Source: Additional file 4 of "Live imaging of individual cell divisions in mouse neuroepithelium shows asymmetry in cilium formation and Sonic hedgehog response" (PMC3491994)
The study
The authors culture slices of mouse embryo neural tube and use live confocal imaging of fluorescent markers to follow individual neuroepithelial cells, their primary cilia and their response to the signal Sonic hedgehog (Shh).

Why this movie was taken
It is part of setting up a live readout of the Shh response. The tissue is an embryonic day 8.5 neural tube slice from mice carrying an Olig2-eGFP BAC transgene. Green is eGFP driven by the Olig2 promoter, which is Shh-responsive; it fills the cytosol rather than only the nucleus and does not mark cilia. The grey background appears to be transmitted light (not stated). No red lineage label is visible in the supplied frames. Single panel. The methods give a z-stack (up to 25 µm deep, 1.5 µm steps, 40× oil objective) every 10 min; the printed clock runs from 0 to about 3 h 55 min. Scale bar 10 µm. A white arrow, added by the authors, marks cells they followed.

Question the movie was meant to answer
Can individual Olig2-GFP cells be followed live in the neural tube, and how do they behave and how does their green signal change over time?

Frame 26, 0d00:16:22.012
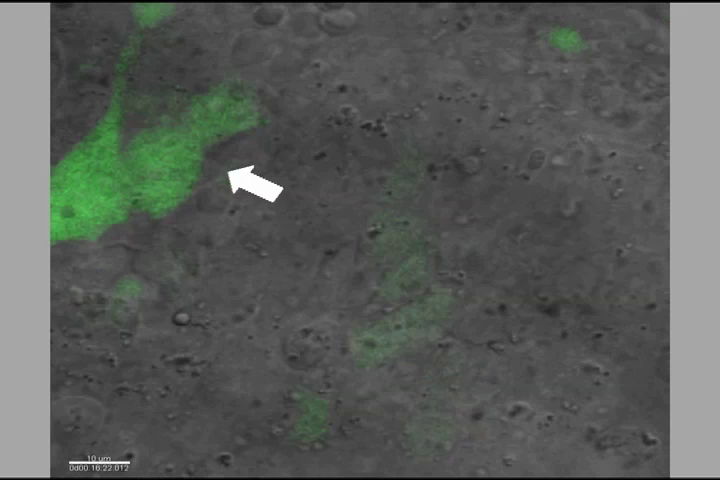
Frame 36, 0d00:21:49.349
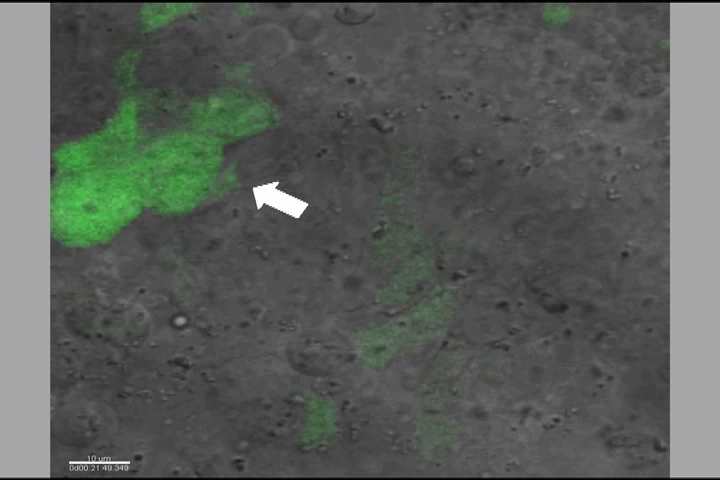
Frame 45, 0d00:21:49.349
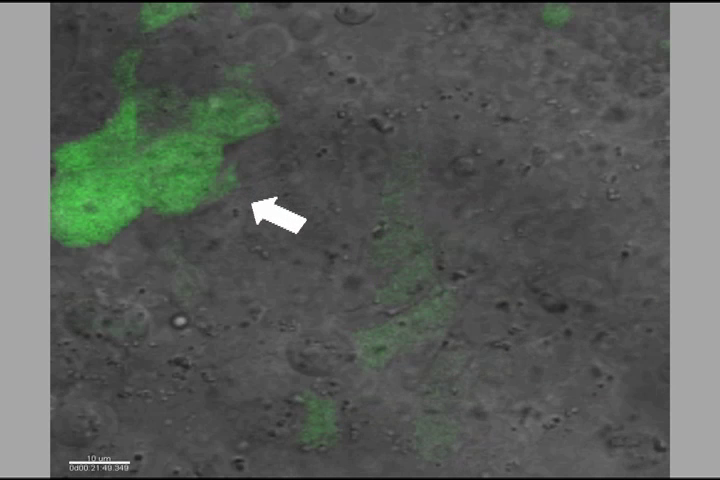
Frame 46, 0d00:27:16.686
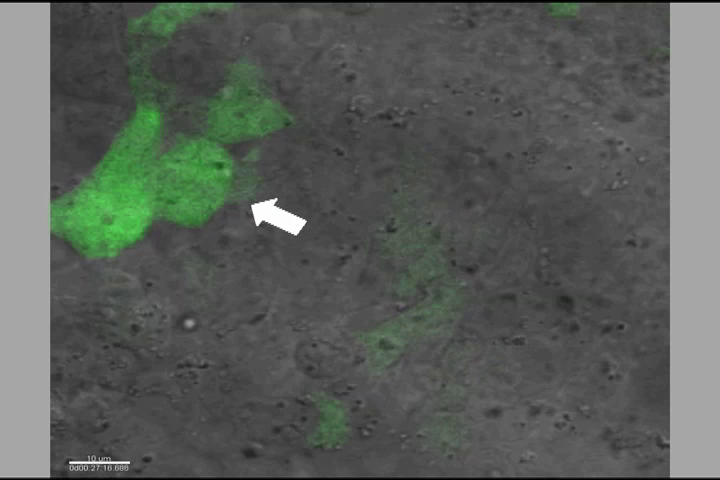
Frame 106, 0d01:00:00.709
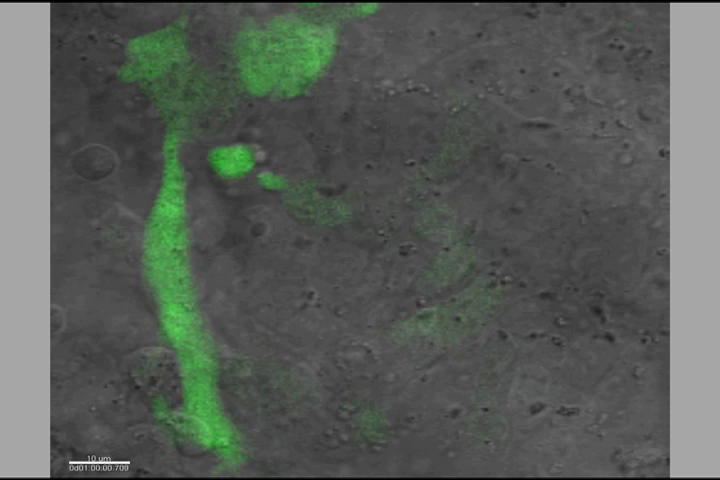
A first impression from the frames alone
A rounded Olig2-eGFP cell probably divides, and its presumed daughters go to different neighbours within minutes. Seen: a round body at 27 min is replaced at 33 min by two similar, equally labelled bodies in the same place. By 38 min one has blended with the third cell. The other is a tapering arm continuous with the brightest cell, with no visible eGFP step at its base, and this arm is gone by about 54 min. Established: M-phase neuroepithelial cells round up, and a cytosolic reporter is shared between daughters. Inference: this is a mitosis of a reporter-positive progenitor followed by unusually fast separation of the sisters. Overlap in depth is the main alternative. The seamless join to a brighter cell could also mean brief cytoplasmic continuity, which I consider unlikely. A division caught live would let sister reporter levels be compared directly.

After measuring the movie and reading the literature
Probable cell division, already flagged by the authors
In one film, one round green cell in a mouse neural tube slice gives way within five minutes to two equally green bodies, probably a division the authors had already marked, but where the two bodies go cannot be seen.

What would settle this could not be run: no z-stack, nuclear or membrane marker comes with the movie. What follows concerns one event in one cell.

A neuroepithelial cell rounds up to divide, and a soluble reporter such as eGFP should be at equal concentration in its daughters. Does that happen beside the authors' first arrow, and do the daughters then part?

The change itself is real. The body is elongated at about 16 min and round at 27 min (eccentricity 0.81, then 0.59). One time point later two bodies lie there, with mean green 58 and 57 against 62 in the round cell and 41 in the third cell. Shifting the outline by 10 pixels keeps the brightness match but lets the size ratio vary from 0.62 to 0.99. The gap is at background level, and held frames agree.

Division is the best reading, at 0.6. Several results count against it. Rounding is clear in one image. The summed area is 95-104% of the round cell's, whereas sections through two equal spherical daughters should give about 126%. Outlines split often, 11-19 times in 44 steps by threshold, and the test does not single out this event. Background texture correlates poorly between time points. Overlap of two cells therefore remains a serious rival, at 0.25.

The second claim, that the presumed daughters go to different neighbours, is not shown. At 38 min the upper body loses its outline and the third-cell patch grows by about its area, but a brightness gradient remains inside it, as abutting or overlapping cells would give. The lower body lay against the brightest cell from the start. The claimed seamless join is wrong in two of three rows: green falls from about 90 to about 62, the mother's level, where a step already existed; the third row shows a weaker step. This argues against, but does not exclude, cytoplasmic exchange. The arm is gone by 54 min; where it went is unseen.

In the other movies, S2 and S5 each show one body becoming two that stay in contact or adjacent; S6 shows no clear division up to frame 150. Fast separation thus appears in 0 of 2 informative movies.

The division claim belongs to the authors. Their legend says two dividing Olig2-GFP cells are followed by the arrow, which tracks this cell from 0 to 49 min, and Figure 7B counts six pairs with eGFP in both sisters. Early process regrowth in daughters and sister separation in another epithelium are published. Only fast separation would be new, and it is untested here.

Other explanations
1. Two cells overlapping at 27 min that moved apart, or a focal change: 0.25. For: frequent splits and merges, poor background correlation, area sum below the spherical expectation. Against: one smooth outline at 27 min, equal brightness, authors' annotation; dim cells on the right change only modestly at 27-38 min (98,700, 109,100, 101,700).
2. Deformation or fragmentation of one damaged cell: 0.13. For: a small body appears at 54 min and is compact and brighter at 60 min (57.5 to 79.4); vacuolated cells appear later. Against: both bodies at 33 min are smooth and large. Whether the 60-min body comes from the upper body is unknown.
3. Cytoplasmic continuity or fusion with the brightest cell: under 0.02. Against: the intensity step remains at 38 min in two of three rows and the arm stays at the mother's level. For: row 180 shows only a weak step. Not tested by bleaching.

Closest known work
Nearest: PMC3491994 (source, opened): the same cell is flagged as dividing. Left as new: only the proposed fast separation of the sisters, which the movie does not show.
PMC5702049 (opened passages): in intestinal organoids about 30% of mitotic sisters separate and about 70% stay adjacent. Same kind of behaviour, tracked with a nuclear marker; different tissue.
PMC5290330 (opened passages): human forebrain neuroepithelial daughters are briefly round and begin regrowing a basal process on average 11.5 min after cytokinesis, so an early tapering daughter is ordinary; different species and region.
PMC5931692 (opened passages): mouse cortical daughters' nuclei leave the subapical zone in about 33-58 min; different region, slower measure.
PMC10570144 (opened passages): mitotic apical constriction in chick and mouse neuroepithelium; no sister separation in the passages read.

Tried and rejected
Noise or repeated frames: rejected. Saturation: none. Watershed failed on the lower body (58 px); hand outlines were then tested by shifting the border. Component splitting cannot tell this event from others: 11, 14 or 19 splits by threshold, most involving objects cut by the image edge; the counted split at 33 min is of the whole cluster, not of the round cell alone. Thresholding failed on the S2 division, so S2 was judged by eye, and S5 and S6 likewise. Registration was too weak to separate focus change from tissue change. Searches found no closer report; only openly licensed titles and abstracts are covered.

